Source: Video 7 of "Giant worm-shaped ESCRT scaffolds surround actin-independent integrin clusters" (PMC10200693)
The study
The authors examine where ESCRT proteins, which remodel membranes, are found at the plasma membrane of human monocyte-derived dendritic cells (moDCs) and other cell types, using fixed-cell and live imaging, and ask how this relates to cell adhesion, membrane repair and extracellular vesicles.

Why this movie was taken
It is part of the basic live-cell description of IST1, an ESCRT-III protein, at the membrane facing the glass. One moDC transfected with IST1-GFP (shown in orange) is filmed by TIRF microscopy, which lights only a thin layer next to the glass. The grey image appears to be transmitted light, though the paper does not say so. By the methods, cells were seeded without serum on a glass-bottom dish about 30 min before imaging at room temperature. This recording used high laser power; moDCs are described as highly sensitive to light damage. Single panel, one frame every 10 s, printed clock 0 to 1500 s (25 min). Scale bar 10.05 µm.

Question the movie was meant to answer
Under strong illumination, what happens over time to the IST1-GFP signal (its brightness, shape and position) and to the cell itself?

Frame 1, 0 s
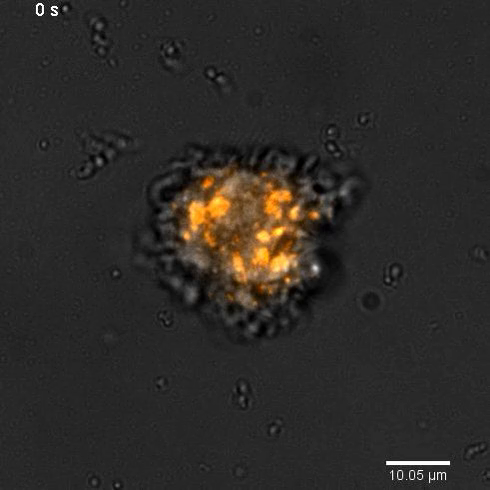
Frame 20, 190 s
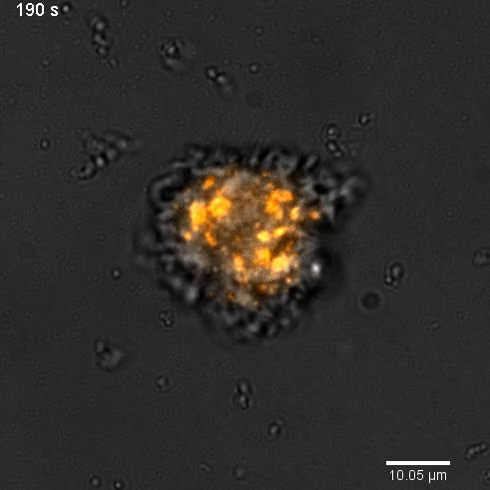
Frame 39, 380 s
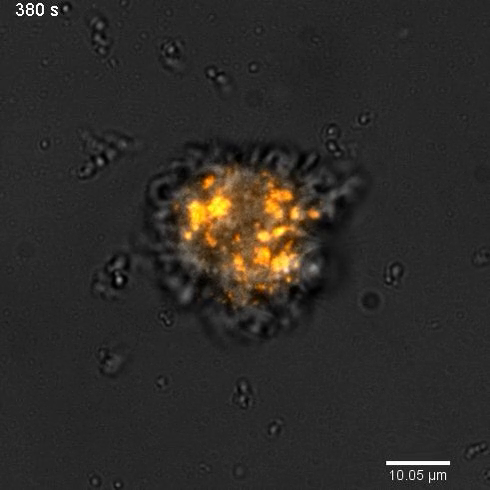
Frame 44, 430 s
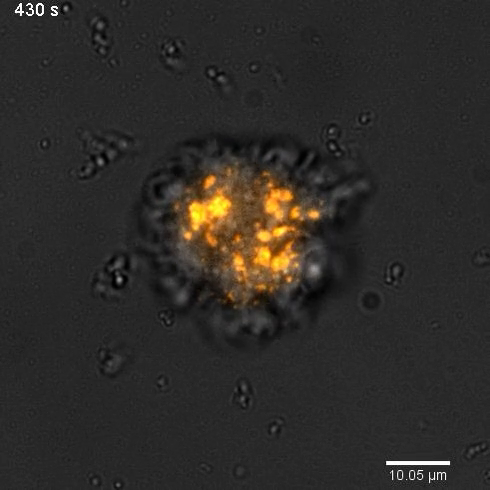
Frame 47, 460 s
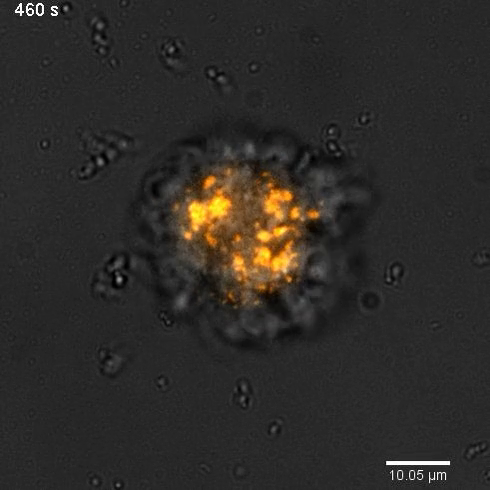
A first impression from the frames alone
IST1 platforms stay fixed for 25 min while the free surface blebs. The frames show the same main patches in the same arrangement before, during and after cell-wide blebbing (about 460-560 s), with debris on the glass as a position reference. ESCRT-III assemblies at many other sites are short-lived, so this persistence is unusual. Inference: a ventral scaffold or adhesion-linked structure may hold IST1 independently of the general cortex. Immobile endosomes, overexpression aggregates, or polymers locked by ATP loss in a dying cell would look the same. Fixed position does not show whether molecules exchange.

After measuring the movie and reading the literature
Adhesion-side protein patches outlast a dying cell
In one light-damaged immune cell, most patches of the membrane-remodelling protein IST1 on the glass-facing side stay in place for 25 minutes while the rest of the cell bulges, which is what the paper's own authors say this movie shows.

A dendritic cell pressed on glass carries micrometre-sized patches of IST1, an ESCRT-III protein, on its underside. Under strong light it blebs around its edge from about 460 s. The first reader noted that the main patches keep their arrangement for 25 minutes. In this one cell, most do.

After removing drift and separating orange from grey, 18 of 19 patches lay within 0.5 µm of their start through the onset of blebbing, and 15 of 19 at the end, with a median of 0.16-0.22 µm. The whole pattern correlated with its start at 0.99 and then 0.91, against at most 0.58 for rotated versions, while the transmitted-light texture of the cell edge fell from 0.97 to 0.13. So the measurement can see change.

Some results go the other way. Four patches exceed 0.5 µm at the end. The left paired patch does so in clipped pixels, and its summed brightness stays within 0.5 µm at four of five times with one outlier; summed brightness leaves five small rim patches unresolved. A peak search found unmatched maxima, up to 14 new and 8 lost. Clipping and noise probably explain most, but local redistribution is possible. Rising brightness is display rescaling.

Videos 5 and 6 also show structures that persist, for about 190 minutes in Video 6. Neither shows blebbing, so persistence through blebbing rests on one cell.

The best explanation is an ESCRT scaffold on membrane stuck to the glass. The paper shows IST1 left on coverslips and behind cells, present without overexpression, apart from EEA1 endosomes, and more abundant after latrunculin B. A link to ordinary adhesions is not supported: no vinculin or talin overlap, and structures form with EDTA. Freezing by light damage is not excluded, since the cell edge was nearly still even before blebbing. Anchor, energy need and molecular exchange are untested.

This is the stated purpose of the movie. The Results say the structures 'persisted after cell death induced by phototoxicity (Video 7)', and the legend calls them immobile for 25 minutes. The Discussion and the reply to reviewers repeat it. None of the figures opened tracks Video 7. Later work on worm wounds reports ESCRT-III lasting hours with slow exchange. What remains new is a displacement count for one cell. The result is real and already in the source paper.

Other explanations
1) Polymers or membrane frozen by light damage or ATP loss. For: this cell's edge was already nearly static before blebbing (0.97 at frame 21), so stillness before 460 s does not argue strongly against it. Against: persistence in V6 and V5 at lower damage. About 15% as main cause, not excluded as contributor. 2) Immobile endosomes. Against: no EEA1 overlap (PCC about 0), LAMP1 only occasionally in ring centres. About 3%; not tested in this cell. 3) IST1-GFP overexpression aggregate. Against: endogenous IST1 and CHMP1B form like structures. No aggregate control in this cell; about 5%, overlapping rival 1. 4) Patches partly replaced in place. For: unmatched maxima. Against: whole-pattern correlation 0.91; exchange cannot be judged, and a search of the paper for FRAP returned no FRAP passage. 5) Frozen overlay artefact: against, noise changes and patches fade unequally; under 1%.

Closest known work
PMC10200693 (source, opened): same movie and same claim; left as new is only the displacement count for one cell. PMC13762749 (opened): ESCRT-III (VPS-32) at large C. elegans wounds persists for hours with slow partial FRAP recovery (t1/2 about 20 min); same long persistence, but at wound edges of a living tissue, with exchange measured. PMC12798694 (opened in part): same lab sees giant IST1-GFP structures on glass again and reports moDC death; passages read say nothing on immobility through death. PMC7551432 (abstract only): ESCRT at HIV budding lasts 45 ± 30 s, the short-lived contrast. PMC10225744 (abstract only): long-lasting flat clathrin lattices and reticular adhesions; Fig. 9 reports no overlap of the ESCRT structures with NUMB, DAB2 or clathrin.

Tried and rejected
Red-channel tracking: many rim 'patches' were transmitted light, so R-B was used. R-B fails where pixels clip, so R+G+B was a cross-check with its own leak. Peak matching as a turnover test gave unmatched maxima in both directions and was too sensitive to clipping and noise to decide; reported as against. V6 ring displacement traced to a 17-px field jump. Brightness rise rejected as biology. My earlier argument that stillness before blebbing rules out freezing was dropped, because the cell edge was itself nearly static then. First script failed on an import.

